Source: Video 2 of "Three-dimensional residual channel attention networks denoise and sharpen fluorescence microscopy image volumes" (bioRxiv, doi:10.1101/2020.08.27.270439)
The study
The authors adapt RCAN to three-dimensional image stacks, train it on matched image pairs, and test it for denoising and resolution enhancement in fixed and live cells.

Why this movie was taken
It is a live-cell test of denoising in long recordings. A live U2OS cell expresses pShooter pEF-Myc-mito-GFP, which labels the mitochondrial matrix. It was imaged by instant structured illumination microscopy (iSIM) at low light intensity (2.2 or 4.2 W/cm², the text gives both). The network was trained on low- and high-intensity volumes of fixed cells. Left: raw iSIM. Right: RCAN output computed from the same data, not a separate recording. Greyscale; each frame is a maximum intensity projection of a volume. 2600 volumes, one every 5.6 s; the printed clock runs from 0 to 14532 s (about 4 h). The focus was readjusted by hand during acquisition. Scale bar given as 5 µm, which looks small for this cell, so treat sizes with caution.

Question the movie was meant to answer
What happens to the mitochondria and their fluorescence signal over hours of low-light volumetric imaging, and how do the raw and network-processed views compare?

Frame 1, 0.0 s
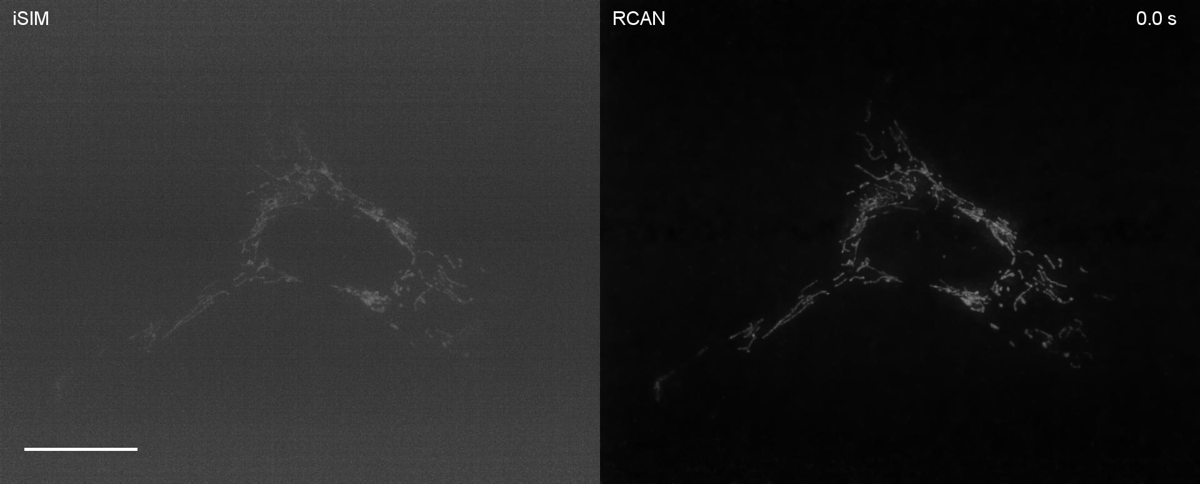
This U2OS osteosarcoma cell carries GFP in its mitochondrial matrix, so the signal outlines each organelle's interior while the rest of the cell stays dark. In cells generally, newly made matrix proteins are imported using the inner-membrane potential, mitofusins and OPA1 fuse mitochondria, DRP1 divides them, and kinesin and dynein carry them along microtubules. The label shows shape and position, but does not directly measure respiration or potential. Four hours of repeated illumination will test whether the mitochondria keep moving and remodelling or fragment and swell under light stress, and whether GFP bleaching outpaces any fresh synthesis and import.

At the start the mitochondria form a mixed population of slender tubules, some branched or overlapping, and shorter rods, with no widespread swelling or rounding. They crowd around a large dark area that is almost certainly the nucleus; the few specks across it are probably mitochondria above or below it, superimposed by the projection. Others line up along a narrow extension of the cell, as expected if they follow microtubule bundles there, while shorter, separate ones scatter through the opposite side. The raw view shows the same main arrangement just above noise, supporting the RCAN view, but the faintest peripheral tubules and apparent breaks rest more heavily on the network's inference.

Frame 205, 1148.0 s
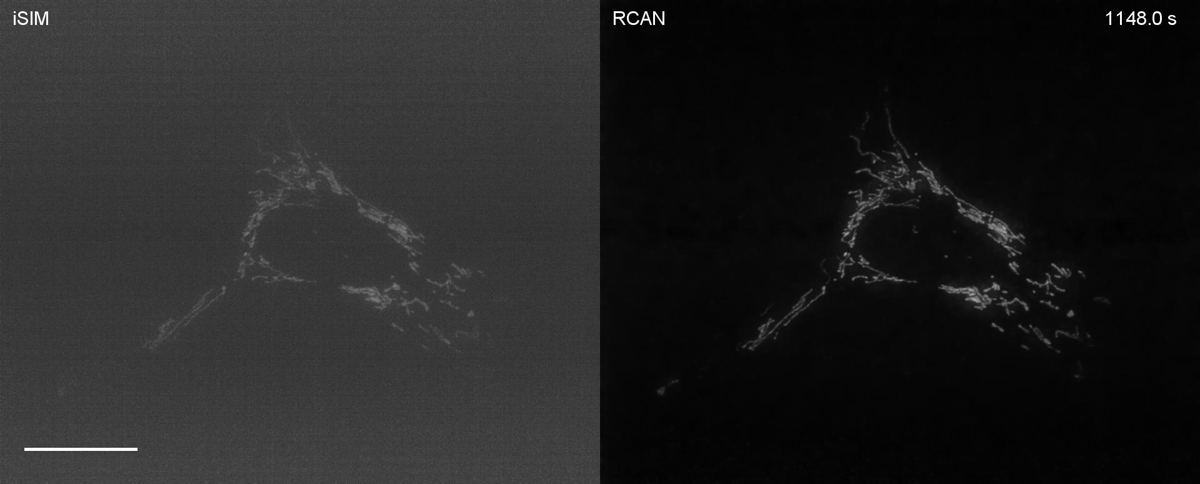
The mitochondria are still being moved and remodelled while the cell keeps their overall layout, so about 205 volumes have caused no visible collapse of the network. At the cell's apex, short faint pieces give way to longer thin tubules reaching outward, clear by about 840 s. Kinesin pulling along microtubules, end-to-end fusion, or both could produce this, though tubules entering the imaged depth could add to it. In the narrow extension, mitochondria draw into a tighter parallel bundle, probably along shared microtubules. Beside the nucleus, the loose chain of short rods rearranges within minutes and leaves a gap. Volumes this far apart cannot separate fission from simple crossing.

The few specks over the nucleus barely move, perhaps because they are confined in the thin cytoplasm there. Matrix GFP brightens instead of bleaching: the raw signal over the tubules gains about 40% above background, smoothly and in every part of the cell, while empty background holds steady. Manual refocusing should act in steps, so continued synthesis and import of the reporter outpacing bleaching is the likeliest cause, although the movie measures neither.

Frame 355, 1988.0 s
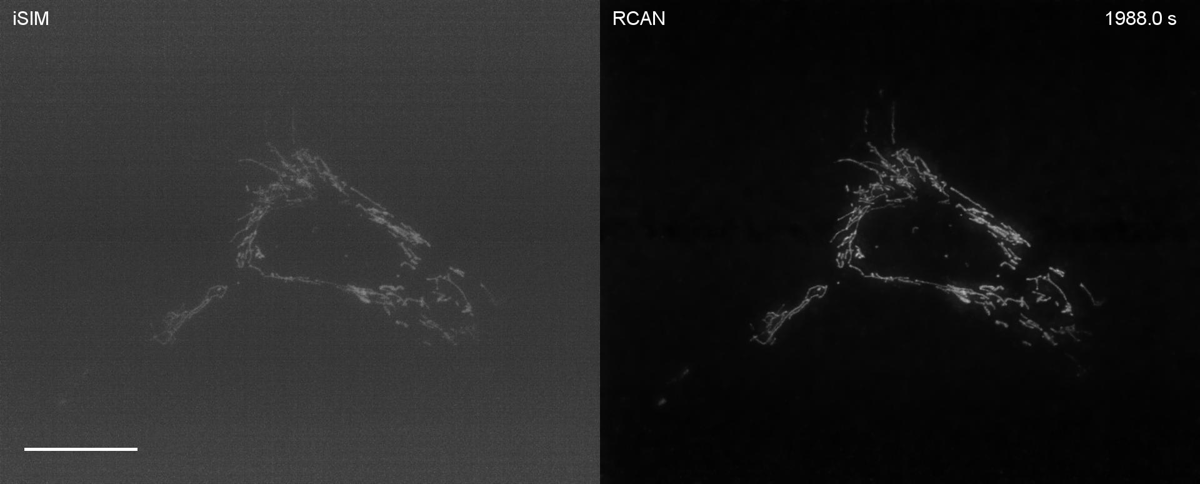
The mitochondria are redistributing along shared tracks, joining up in one part of the cell while separating in another. Beneath the nucleus, the gap noted earlier closes: rods still stand apart at 1288 s, nearly meet by 1428 s, and form a thin, continuous-looking file from about 1568 s that is still there at 1988 s. The raw view shows this file too. Motors probably draw mitochondria along microtubules skirting the nucleus. Whether their membranes fused or they merely lie end to end is unresolved, since no matrix mixing is tested.

At the base of the narrow extension, the mitochondria stay nearly linked to the perinuclear group until 1848 s, then leave a clear gap by 1988 s, with one small speck between and a looped near end. Fission followed by retraction, or simple transport apart, could explain this. At the apex, the outermost tubules become separate from the main cluster.

Most mitochondria remain slender, without general swelling. Matrix GFP keeps climbing, by nearly another fifth since 1148 s, so bleaching still lags behind whatever is replenishing the reporter, and there is no clear sign of light damage.

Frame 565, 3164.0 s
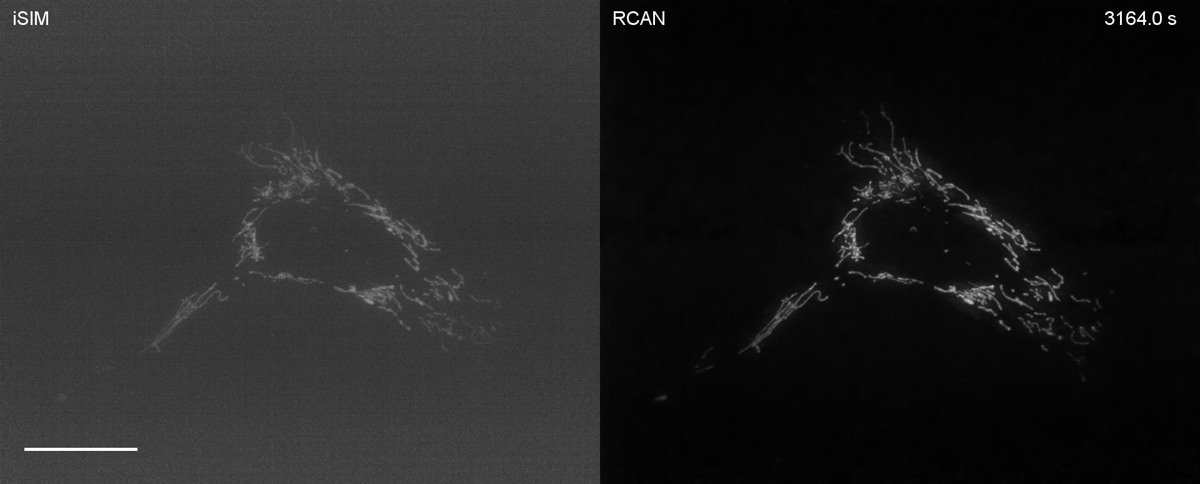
The mitochondria keep trading places within the same overall layout, and links formed earlier prove reversible. The file beneath the nucleus comes away from the group at the nucleus's flank by 2772 s, then opens midway between 2968 and 3164 s. This fits either rods lying end to end and being pulled apart by motors, or a fused tubule divided by DRP1. From about 2576 s the flank group also separates from the apical cluster, where long, curved tubules now fan outward.

In the narrow extension, the looped near end opens by about 2576 s into a hook that persists, while the rest of the bundle becomes straighter and more parallel, probably drawn out along microtubule bundles. A small distal mitochondrion appears closer to this bundle from 2380 s, suggesting inward transport, although a different one could have entered focus.

The curved speck over the nucleus still holds its position. Matrix GFP has gained nearly another fifth and now stands at about twice its starting level, far too large and steady a rise for occasional refocusing to be the simplest cause. Tubules remain slender, so nearly 53 minutes of imaging has produced neither wholesale fragmentation nor swelling.

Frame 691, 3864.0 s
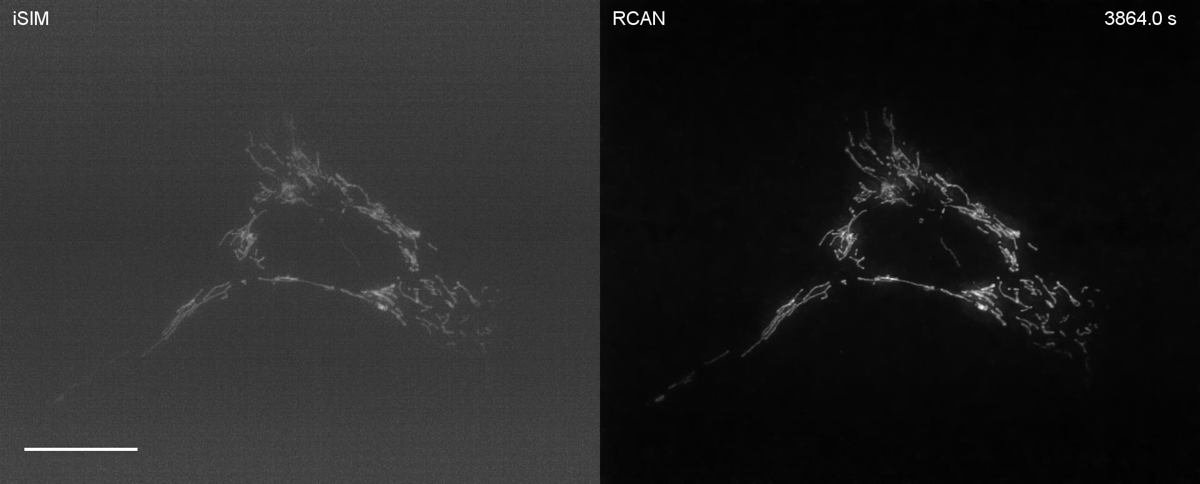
The mitochondria beneath the nucleus rebuild their bridge by trial and error. Thin tubules span the gap by 3500 s, part again by 3640 s, and reconnect by 3752 s as a longer, thicker file still present at 3864 s in both views. The quick reversal suggests motors sliding mitochondria along a shared track, with brief contact or fusion; only matrix mixing could tell which.

The cluster at one end of this file sends a thin tubule over the nucleus. By 3192 s it reaches one of the stationary specks, which then ceases to be separate; a second speck lies against its side as a short branch from about 3444 s and is gone by about 3584 s. Both look like fusion, though crossing at different depths is possible. The tubule comes away from the cluster by 3864 s. The raw view shows it faintly. In other mammalian cells KIF5B draws out such tubules [PMC7478960], and tension can make them break off, also in U2OS [PMC10998583]; that may be happening here.

The curved speck stays nearby, now ring-like. In the narrow extension the hooked near end straightens briefly around 3388 s, while mitochondria line up toward the tip. Matrix GFP rises another 7%, without general swelling; a bright spot in the cluster may just be overlap.

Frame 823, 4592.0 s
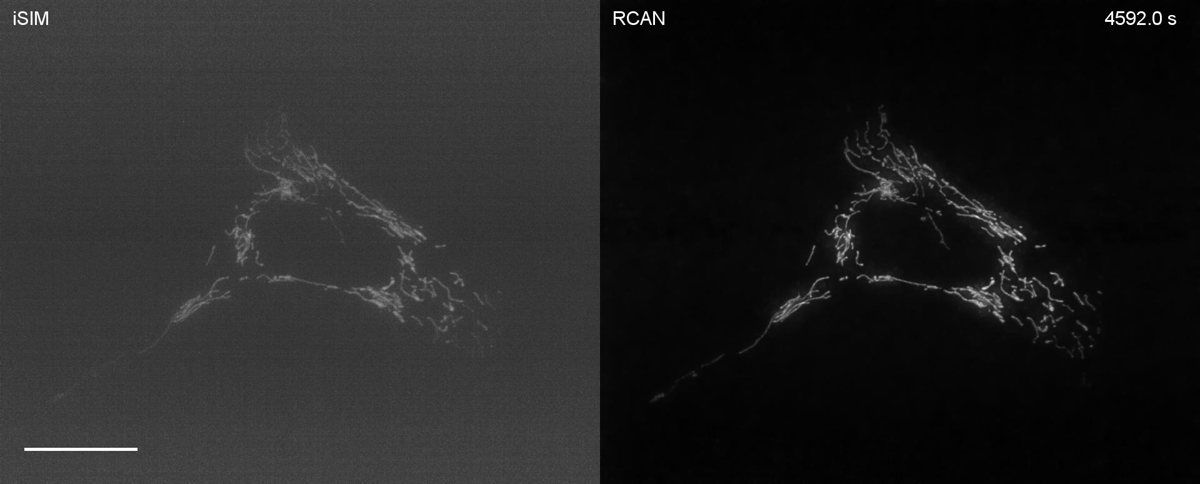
The mitochondria now close gaps around the nucleus rather than falling apart. At the flank nearest the scattered rods, a compact cluster stays separate until about 4368 s, then tubules from both sides converge and nearly bridge the gap by 4592 s. On the opposite flank, short pieces form a broken chain toward the apical cluster. Motor transport, fusion or mere alignment could each produce these links. From about 4100 s, mitochondria along the cell's straight edge form longer parallel tracks, probably following microtubules there.

Not all movement is inward: a rod that first projects from the flank cluster stands alone outside it by 4480 s, so transport or fission has separated it.

The file beneath the nucleus has outlasted its earlier versions, though it is thin and perhaps briefly broken at one end. The tubule across the nucleus also remains in place, perhaps tethered or confined. The bright spot fades by 4228 s, which favours transient overlap over lasting swelling. Tubules remain slender. Matrix GFP gains only about 5% more, so the early rise is slowing, as expected if bleaching or dilution is catching up with the supply of new reporter.

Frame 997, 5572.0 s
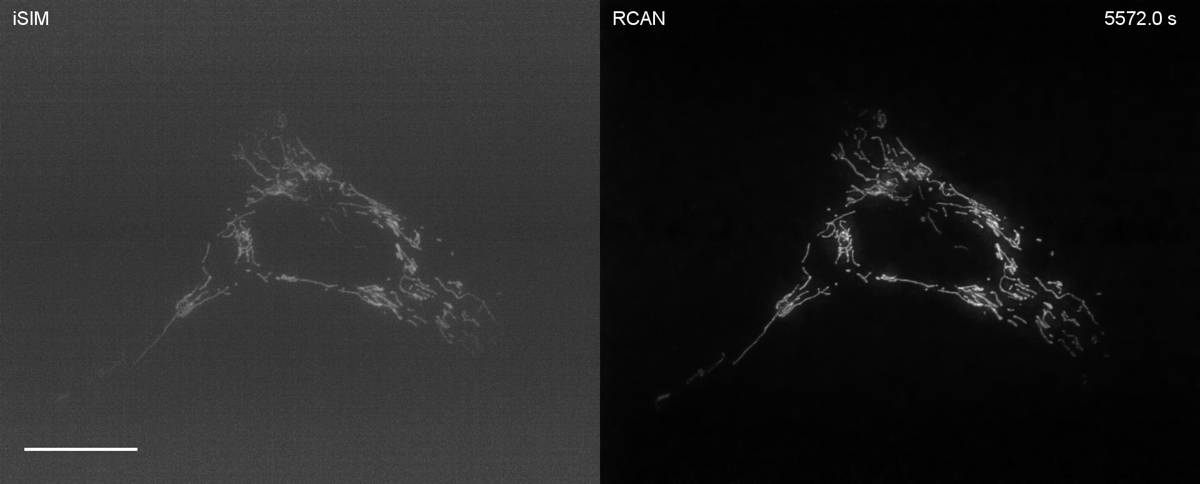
The thin mitochondrion over the nucleus divides. It is still one piece at 5488 s; by 5516–5544 s it is a longer stub in the old place and a shorter, separate arc, together about as long as before. The raw view shows both. Conserved length favours fission over part of the tubule leaving focus. The stub stays put while the arc lies free at 5572 s, so the piece that broke away was not tethered.

Elsewhere remodelling runs both ways. The parallel tracks along the cell's straight edge, still long at 4760 s, become shorter, more clumped pieces by 5572 s. At the apex, the outward fan turns wavy from about 5096 s and its outermost tubule curls into a separate loop. Fission could explain this, as could loss of motor tension or a retreating cell margin.

The rod stranded outside the flank barely moves, but by 5572 s a tubule from the narrow extension comes almost end to end with it, in both views. Further out, a tubule kinked at 5264 s straightens by 5404 s and lengthens, probably pulled along microtubules. The file beneath the nucleus persists. Matrix GFP rises about 6% more, and tubules remain slender.

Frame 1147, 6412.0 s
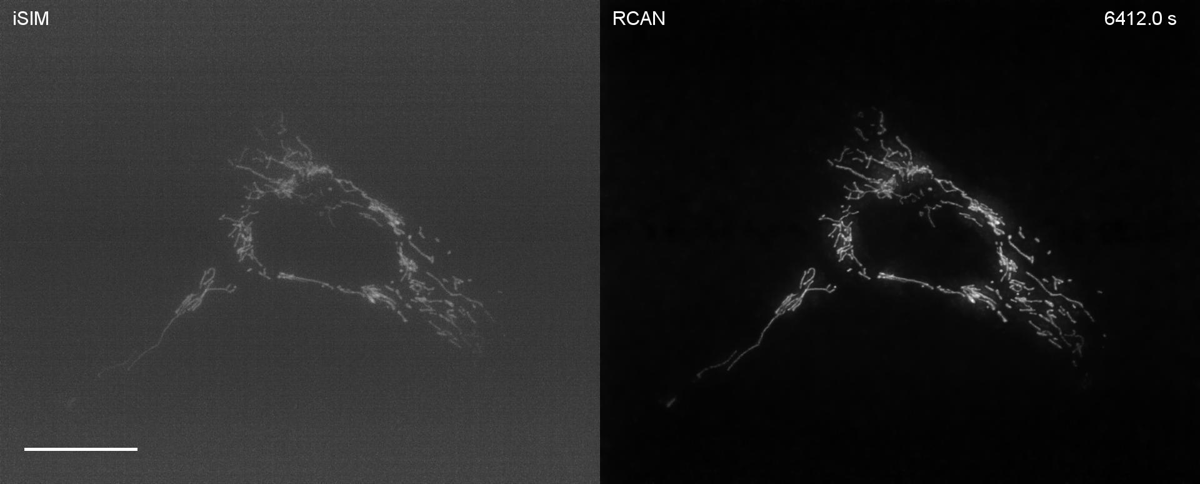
Two mitochondria at the base of the narrow extension combine into a loop. The tubule that had approached the stranded rod curls into a hook by 5768 s and comes away from the bundle as a free curl by 5880 s. It touches the rod by 5936 s, and by 6048 s the two make one closed loop, with no separate rod left. The loop meets the bundle again by about 6104 s, partly opens, and recloses by 6412 s, in both views. Fusion would explain the rod's disappearance, though close overlap is not excluded.

The arc that broke from the tubule over the nucleus drifts to the flank nearest the scattered rods, touches it by 5852 s and is no longer distinct by 5880 s. Delivery by a motor fits this steady, one-way path, and it may have fused there. The ring-like speck and the remaining stub stay in place.

Among the scattered mitochondria, curled pieces give way by 6412 s to straighter rods lying roughly parallel. Longer tubules reappear along the straight edge, so its earlier shortening was reversible, while a gap opens between them and the flank group. The file beneath the nucleus survives small breaks. Matrix GFP rises only about 3% more, and tubules stay slender.

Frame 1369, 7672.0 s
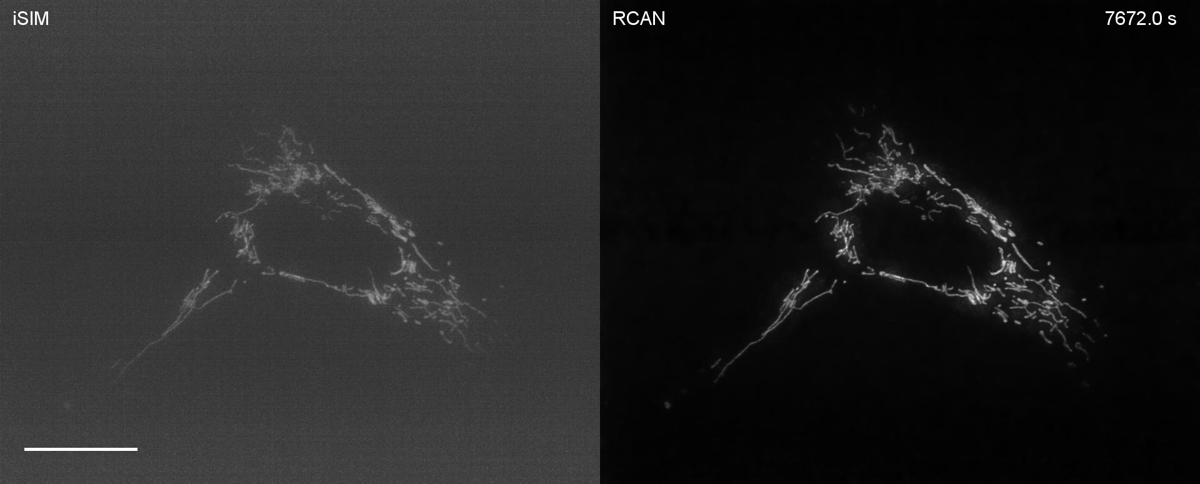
The mitochondria undo the closed loop at the base of the narrow extension. It narrows by 6832 s, stays closed until about 7224 s, opens at its top by about 7280 s, and by 7672 s its two arms lie nearly straight, in both views. Fission of a sealed ring or the unfolding of two pressed tubules would both look like this. A separate tubule beside it, which was never part of the loop, still reaches back toward the nucleus's flank.

The file beneath the nucleus pulls away from its neighbouring cluster by 6636 s and rejoins by about 7340 s, so it too is a renewable link. From that cluster, a thin tubule projects over the nucleus's edge by 7672 s, probably motor-drawn. Just above it, a mitochondrion bows along the nuclear border from about 7252 s, while on the opposite flank a tubule now nearly bridges to the apical cluster.

The small ring-like mitochondrion over the nucleus, long curved, keeps its place. In other cells rings can accompany stress, but a single one is weak evidence. Most tubules stay slender. Matrix GFP is about 2.5 times its starting level and almost level, so supply and loss of fluorescent reporter are now nearly balanced.

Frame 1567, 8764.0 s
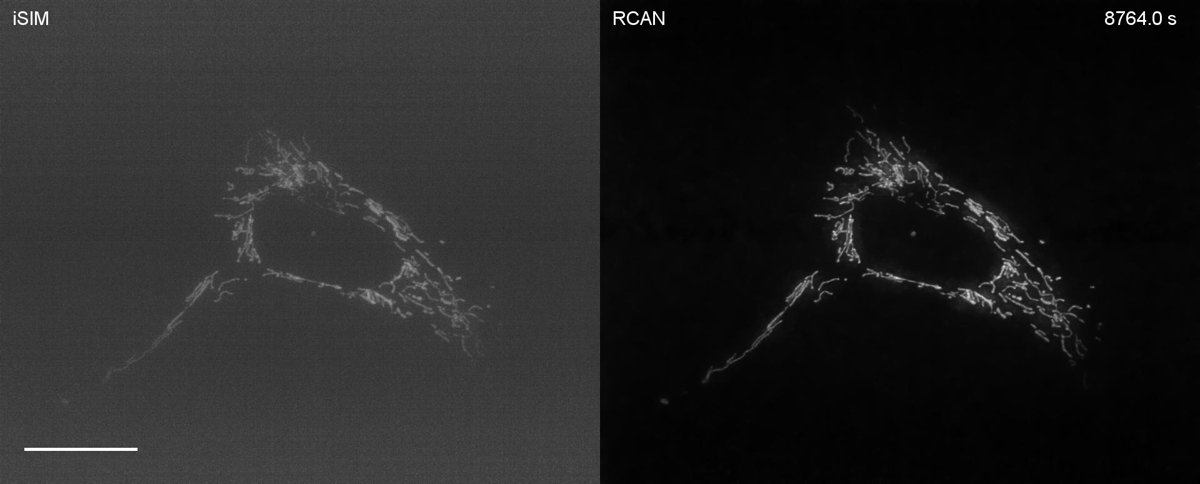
A thin mitochondrion appears to cross the nuclear region, from the cluster at the end of the lower file to the straight edge. The tubule projecting from that cluster is replaced by a detached strand by 7840 s, which advances until 8400 s and is lost by 8596 s. This steady drift suggests motor transport along a microtubule above or below the nucleus. It is barely detectable in the raw view, so its detachment and identity are inferred.

The ring-like mitochondrion leaves its long-held place from about 7950 s and moves farther over the nucleus by 8400 s, then stays put, perhaps tethered again.

At the extension's base, the tubule reaching back comes off the bundle by 7784 s, keeps its length until about 8120 s, and by 8344 s has become two pieces. One rejoins the bundle's tip by about 8568 s; the other is left as a free, curling piece. The raw view shows this too. Division fits better than sliding apart, because a single tubule was visible beforehand. Farther out, wavy tubules straighten and reach slightly tipward. Mitochondria on the nearby flank curl around 8204 s, then become more parallel. Tubules along the straight edge are shorter and more clumped again, while matrix GFP stays near its highest level.

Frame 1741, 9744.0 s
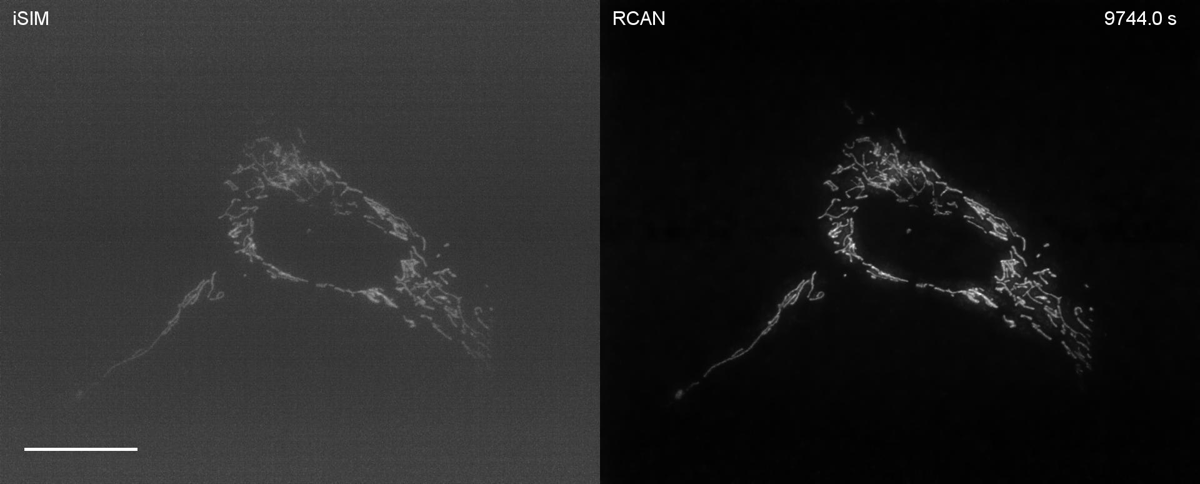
The mitochondria renew contact beneath the nucleus by extending from the flank, while that same file loosens elsewhere. The flank group is still apart from the file at 9268 s, drops pieces toward it by 9408 s, meets it by 9576 s and forms a nearly continuous curve by 9744 s, in both views. Meanwhile the file's middle thins into short pieces, so motors may be shifting mitochondria along a shared microtubule track rather than adding to the chain; fission could also contribute.

In the narrow extension, the small mitochondrion at the tip drifts steadily inward as the tubule behind it lengthens to nearly meet it. Dynein transport or a retracting tip would both fit, since the plasma membrane is unlabelled. At the extension's base, the separate hooked piece compacts by about 9100 s, then lies hooked against the bundle by 9744 s.

The long tubule outside the flank gives way to shorter pieces, while the speck over the nucleus stays put. Matrix GFP has levelled off at about two and a half times its starting level, so any bleaching is being offset, and tubules remain slender without general swelling.

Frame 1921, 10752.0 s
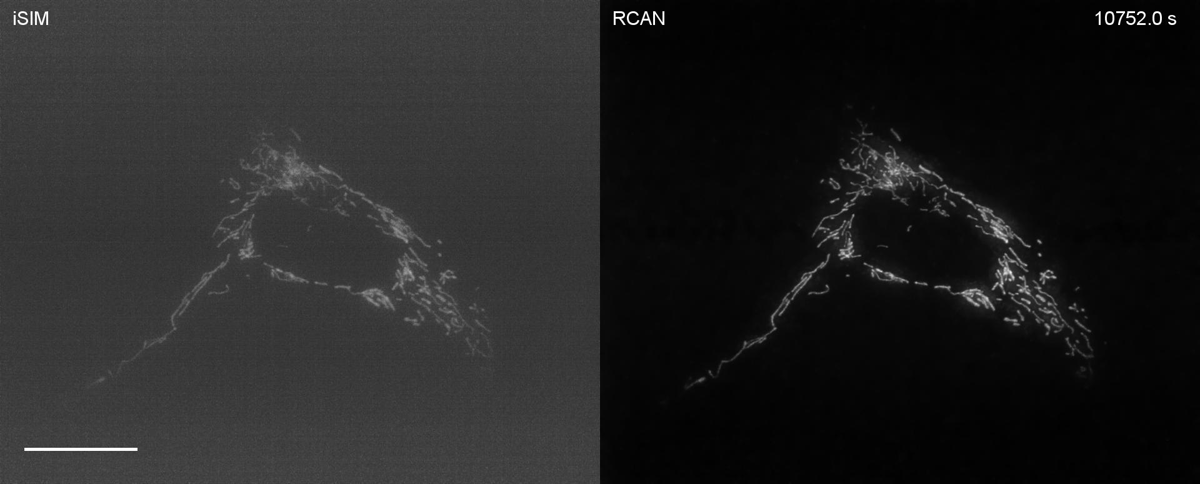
The mitochondria in the narrow extension shift toward the cell body and regain contact with the perinuclear population. The bundle's near end advances after 9912 s, pieces span the gap to the nucleus's flank by 10080 s, and a long tubule nearly closes it by 10248 s, in both views. The hooked piece stays behind, so it was probably separate rather than part of the bundle. Tip mitochondria also drift inward while tubules between become wavier. Dynein transport could do this, but the added slack also fits a shortening extension; the plasma membrane is unlabelled.

Beneath the nucleus, the flank's new link to the file opens by about 10248 s, so that contact was brief. From the same flank cluster, a thin tubule projects over the nucleus at 10248 s, then drifts farther in as a detached strand, as strands did earlier from the cluster at the file's other end; motor transport with fission is plausible. The speck over the nucleus alternates between a dot and a short rod, as a tumbling curved mitochondrion would. Along the straight edge, tubules realign into longer lines by 10584 s.

Matrix GFP reaches its maximum near 10000 s and then slips by a few per cent, the first hint that loss outruns supply. Tubules remain slender after three hours.

